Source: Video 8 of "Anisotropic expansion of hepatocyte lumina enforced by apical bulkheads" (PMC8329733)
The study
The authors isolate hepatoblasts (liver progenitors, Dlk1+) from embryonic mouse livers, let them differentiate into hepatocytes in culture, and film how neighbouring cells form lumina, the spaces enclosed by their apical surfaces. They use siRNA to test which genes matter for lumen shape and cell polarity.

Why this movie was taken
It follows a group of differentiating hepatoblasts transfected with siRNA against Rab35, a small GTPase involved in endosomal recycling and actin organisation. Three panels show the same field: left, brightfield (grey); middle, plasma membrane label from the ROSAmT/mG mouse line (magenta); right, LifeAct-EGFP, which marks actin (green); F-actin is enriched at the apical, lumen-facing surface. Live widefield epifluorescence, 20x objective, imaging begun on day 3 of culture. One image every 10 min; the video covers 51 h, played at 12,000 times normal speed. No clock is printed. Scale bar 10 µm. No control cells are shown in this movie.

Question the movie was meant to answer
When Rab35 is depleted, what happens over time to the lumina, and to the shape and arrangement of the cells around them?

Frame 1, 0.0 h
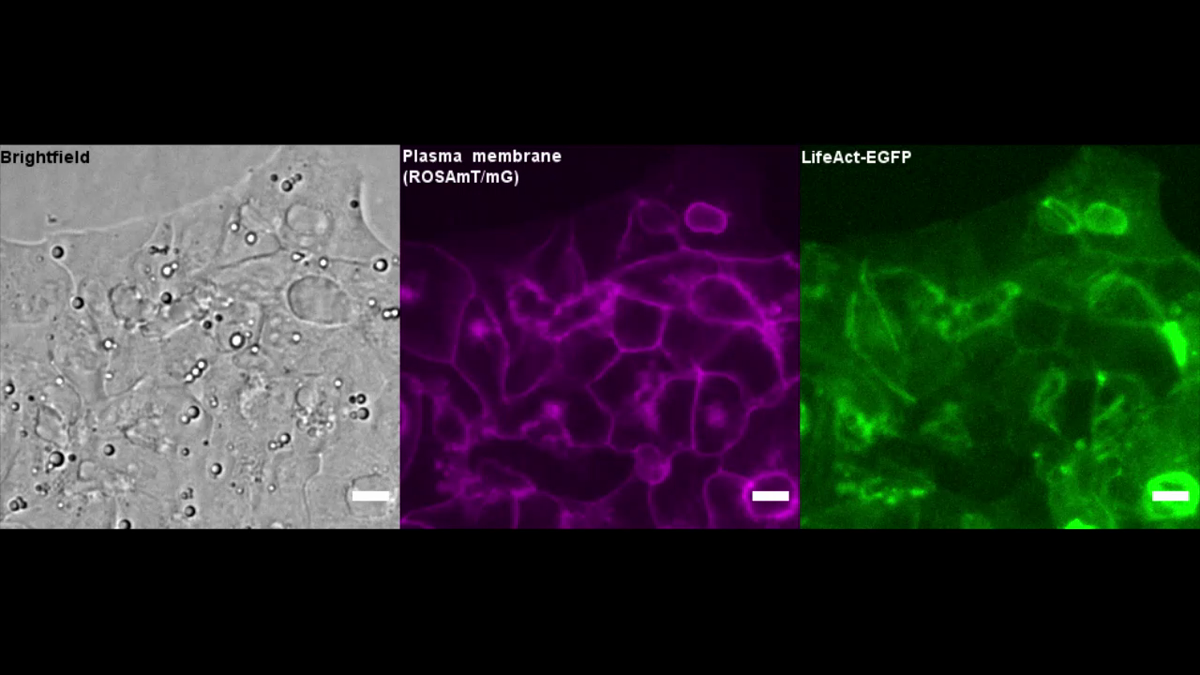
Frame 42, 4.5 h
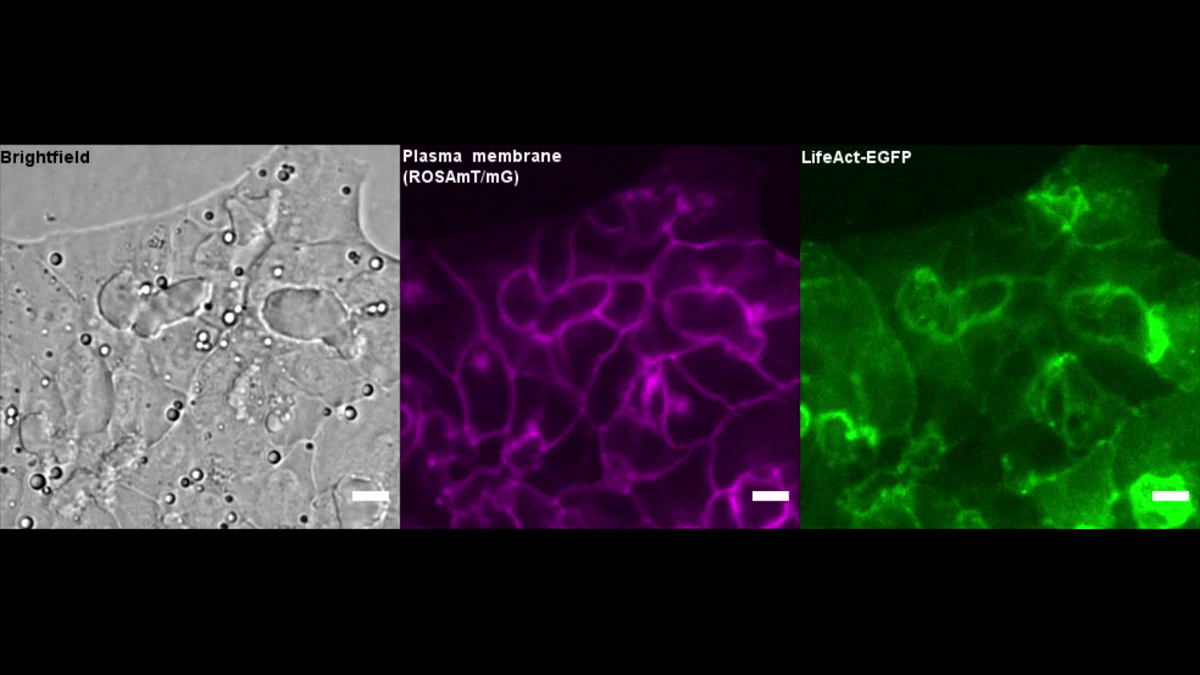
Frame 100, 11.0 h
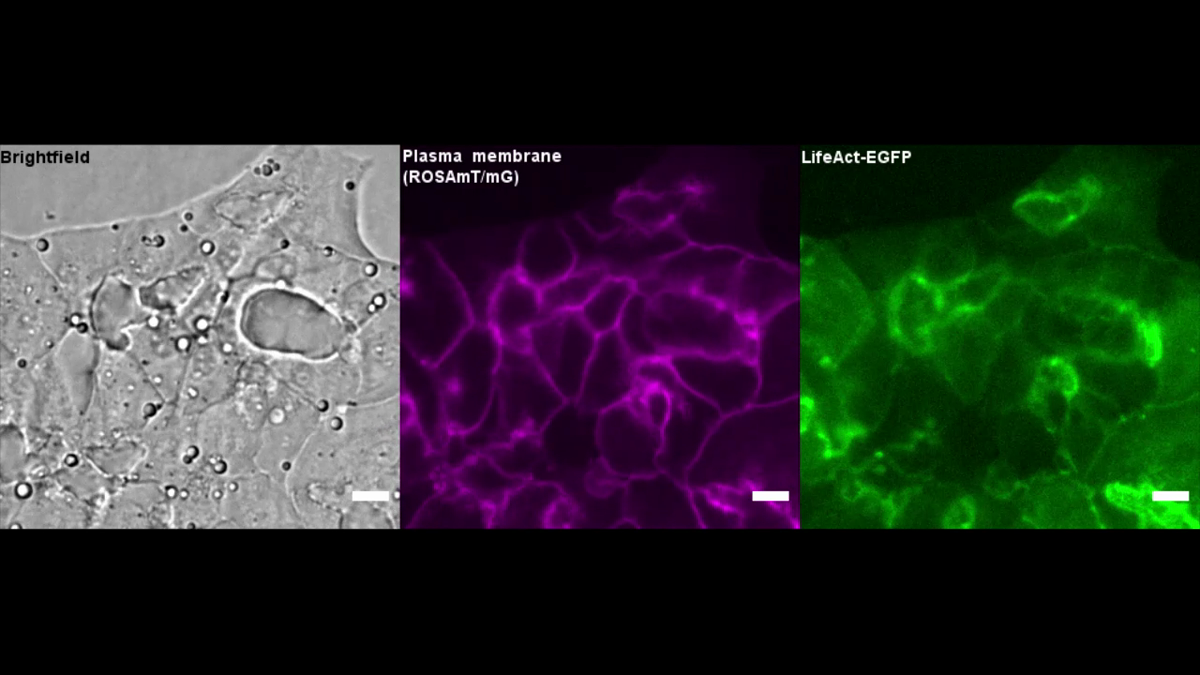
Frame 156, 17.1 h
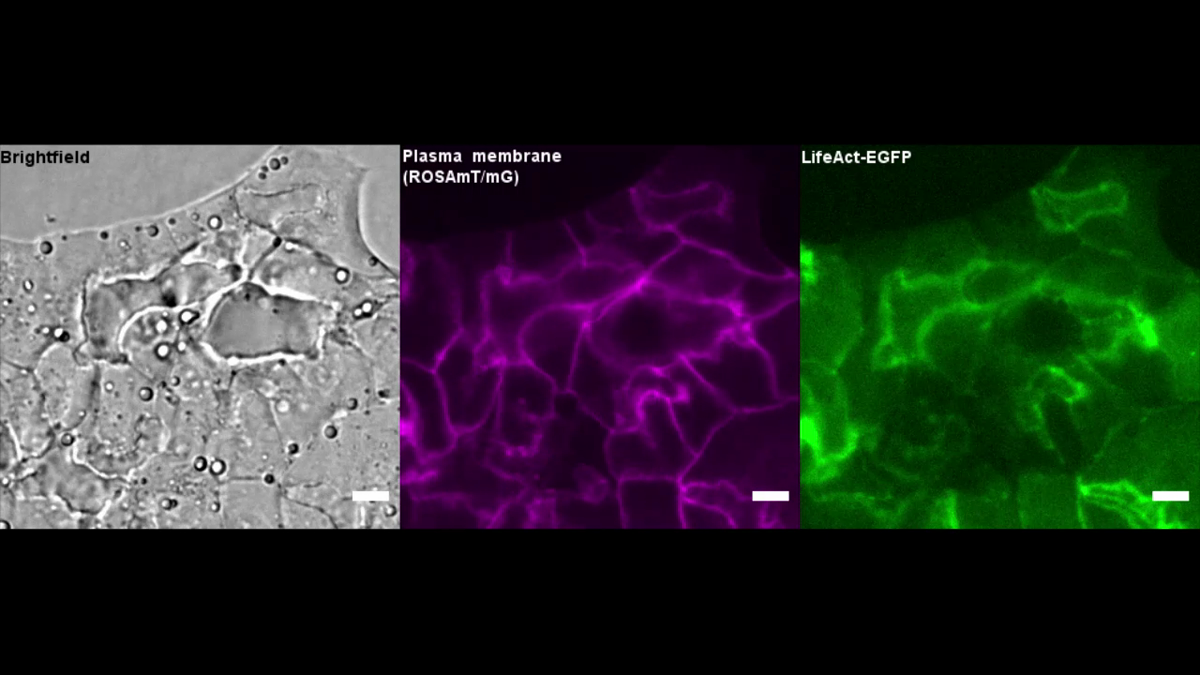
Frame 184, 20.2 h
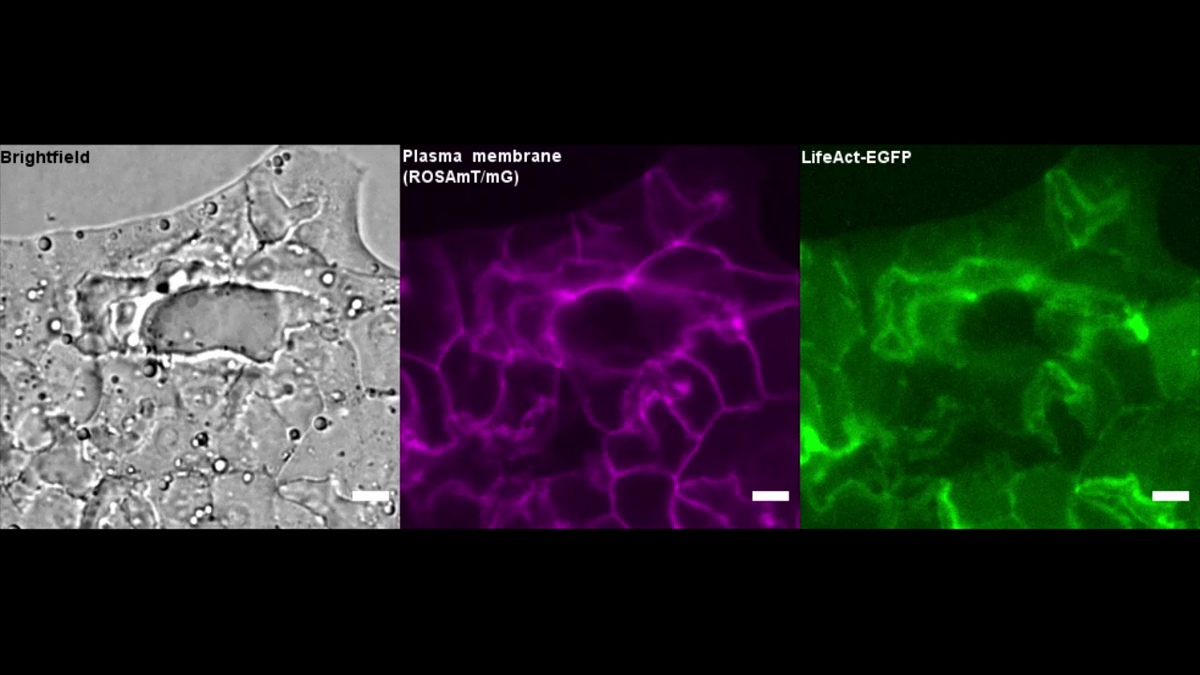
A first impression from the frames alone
Thin LifeAct lines span the large lumen for hours and are lost before it becomes a rounded cavity. Seen: from about 6.5 h fine LifeAct lines with brightfield counterparts cross the lumen. One is clear at 11 to 13 h, and by 16 to 17 h only a ragged edge remains. The lumen later widens, with no comparable actin-rich partition after 28.8 h. Known: hepatocyte apical bulkheads traverse canaliculi and contain actomyosin, and later work reports their loss after Rab35 silencing. Inference: these may be bulkhead-like folds that form and then fail, so the defect could lie in maintaining them rather than starting them. Seams between cells above or below the lumen remain equally possible.

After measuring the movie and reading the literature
Actin line crossing a lumen: seam or brace?
In one growing liver-cell lumen a thin actin line really does stay in place for about nine hours, but one flat image cannot tell whether it is a border between cells above or below the lumen or an internal brace, and the paper already says that braces vanish before lumina become round.

The deciding test, optical sections with a junction marker, cannot be run on these files; what follows concerns one line in one lumen.

The observation holds. Fine actin branches appear inside the large lumen at about 6-8 h. From 8.5 to 17.4 h one is a sharp line at a constant position (x=285-289), above both flanks, with a dark brightfield line within about a pixel. The same filter finds almost nothing in the later rounded cavity, and the stage does not drift. 'Lost' is too simple: lengthwise actin lines remain in that region to about frame 181, and the right wall then advances over it by about 21-22 h.

Its identity is open. I lean to a seam between cells in the roof or floor (0.55). The line branches, then with the lower rim and right wall outlines a nearly closed loop 14 um wide. LifeAct differs on its two sides from frame 84, though not before. It holds still while the lumen's left end moves 14 um. In V7, the other Rab35 movie, a chord crosses one round lumen and appears to end where the two cells' border meets the rim. A junction outside the lumen reaches the rim near the line's foot at frames 120-136, but at frames 90-104 it is about 4 um away, which counts against a simple seam. The loop has a gap, and no membrane signal marks the line. A bulkhead remains possible (0.33): bulkheads also coincide in actin and brightfield, and are said to be spaced in the range of the lumen diameter, although V1 stripes are about 2 um apart.

The line is not peculiar to Rab35 loss. Two of four other movies opened have lines crossing a wide lumen, and one, V4, is untreated. The sequence 'lost before rounding' did not repeat in V7: its line is seen after the lumen is already round.

The proposed biology is already in the source paper, which names Video 8 when stating that disappearance of bulkheads precedes a spherical lumen. Its Fig 6b shows this field without actin and nothing between 0 and 19 h. PMC10481669 reports gradual disappearance of bulkheads in swelling canaliculi under DCA. What is left is a description of one line's 9 h and absorption. 'Maintenance rather than initiation' is untested: there are no lifetimes in control, depleted and rescued cells. Caution for readers: without depth information, isolated lines in wide lumina should not be counted as bulkheads.

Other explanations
1. Apical bulkhead, or a coarse one that fails as the lumen widens, p about 0.33. For: actin and brightfield coincide as in the paper's stripes, bulkheads arise from top or bottom and divide the lumen only partly; the paper puts spacing in the range of lumen diameter, which about 14 um in a lumen about 17 um wide would fit. V4's untreated wide lumen also has internal lines before turning into a striped tube, which fits nascent bulkheads as well as seams. Against: branched, becomes a loop, and V1 stripes are about 2 um apart.
2. Septum left by fusion or extension of lumina, p about 0.08. For: the paper reports fusion in this movie. Against: one continuous oval outline before and during.
3. Artefact of drift, duplicates, display or noise, p <0.03.

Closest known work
Nearest: PMC8329733 (opened; source), same sequence claimed with this movie cited. Left as new: only the roughly 9 h record of one line, its fixed position and its later absorption.
PMC10481669 (opened, passages): in DCA-treated hepatocytes canaliculi swell, bulkheads protrude less and then disappear; same order, different trigger.
PMC11607689 (opened, passages): Rab35 silencing gives loss of bulkheads and isotropic expansion; no lifetime of one partition in the passages read.
PMC9930133 (abstract; opened, text search for Rab35 and spacing gave no match): bulkheads have tight-junction loops and actomyosin and persist under injected pressure.
PMC8441857 (commentary): could not be opened.

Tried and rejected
Phase correlation for drift gave the same -0.7 px for every frame, not trusted; template matching used instead. Lower-rim brightness step: edge effect at frames 94-112, then x=295, 293, 280, only roughly at the line. 'Clean loss by 16-17 h' rejected. My earlier statement that no untreated movie has such a line was wrong: a closer look at V4 found lines inside its wide lumen. My earlier 'closed ring' is narrowed to nearly closed. My earlier remark that V7 has no stripes before it expands rests on sampled frames only and is dropped as evidence. Artefact rejected.

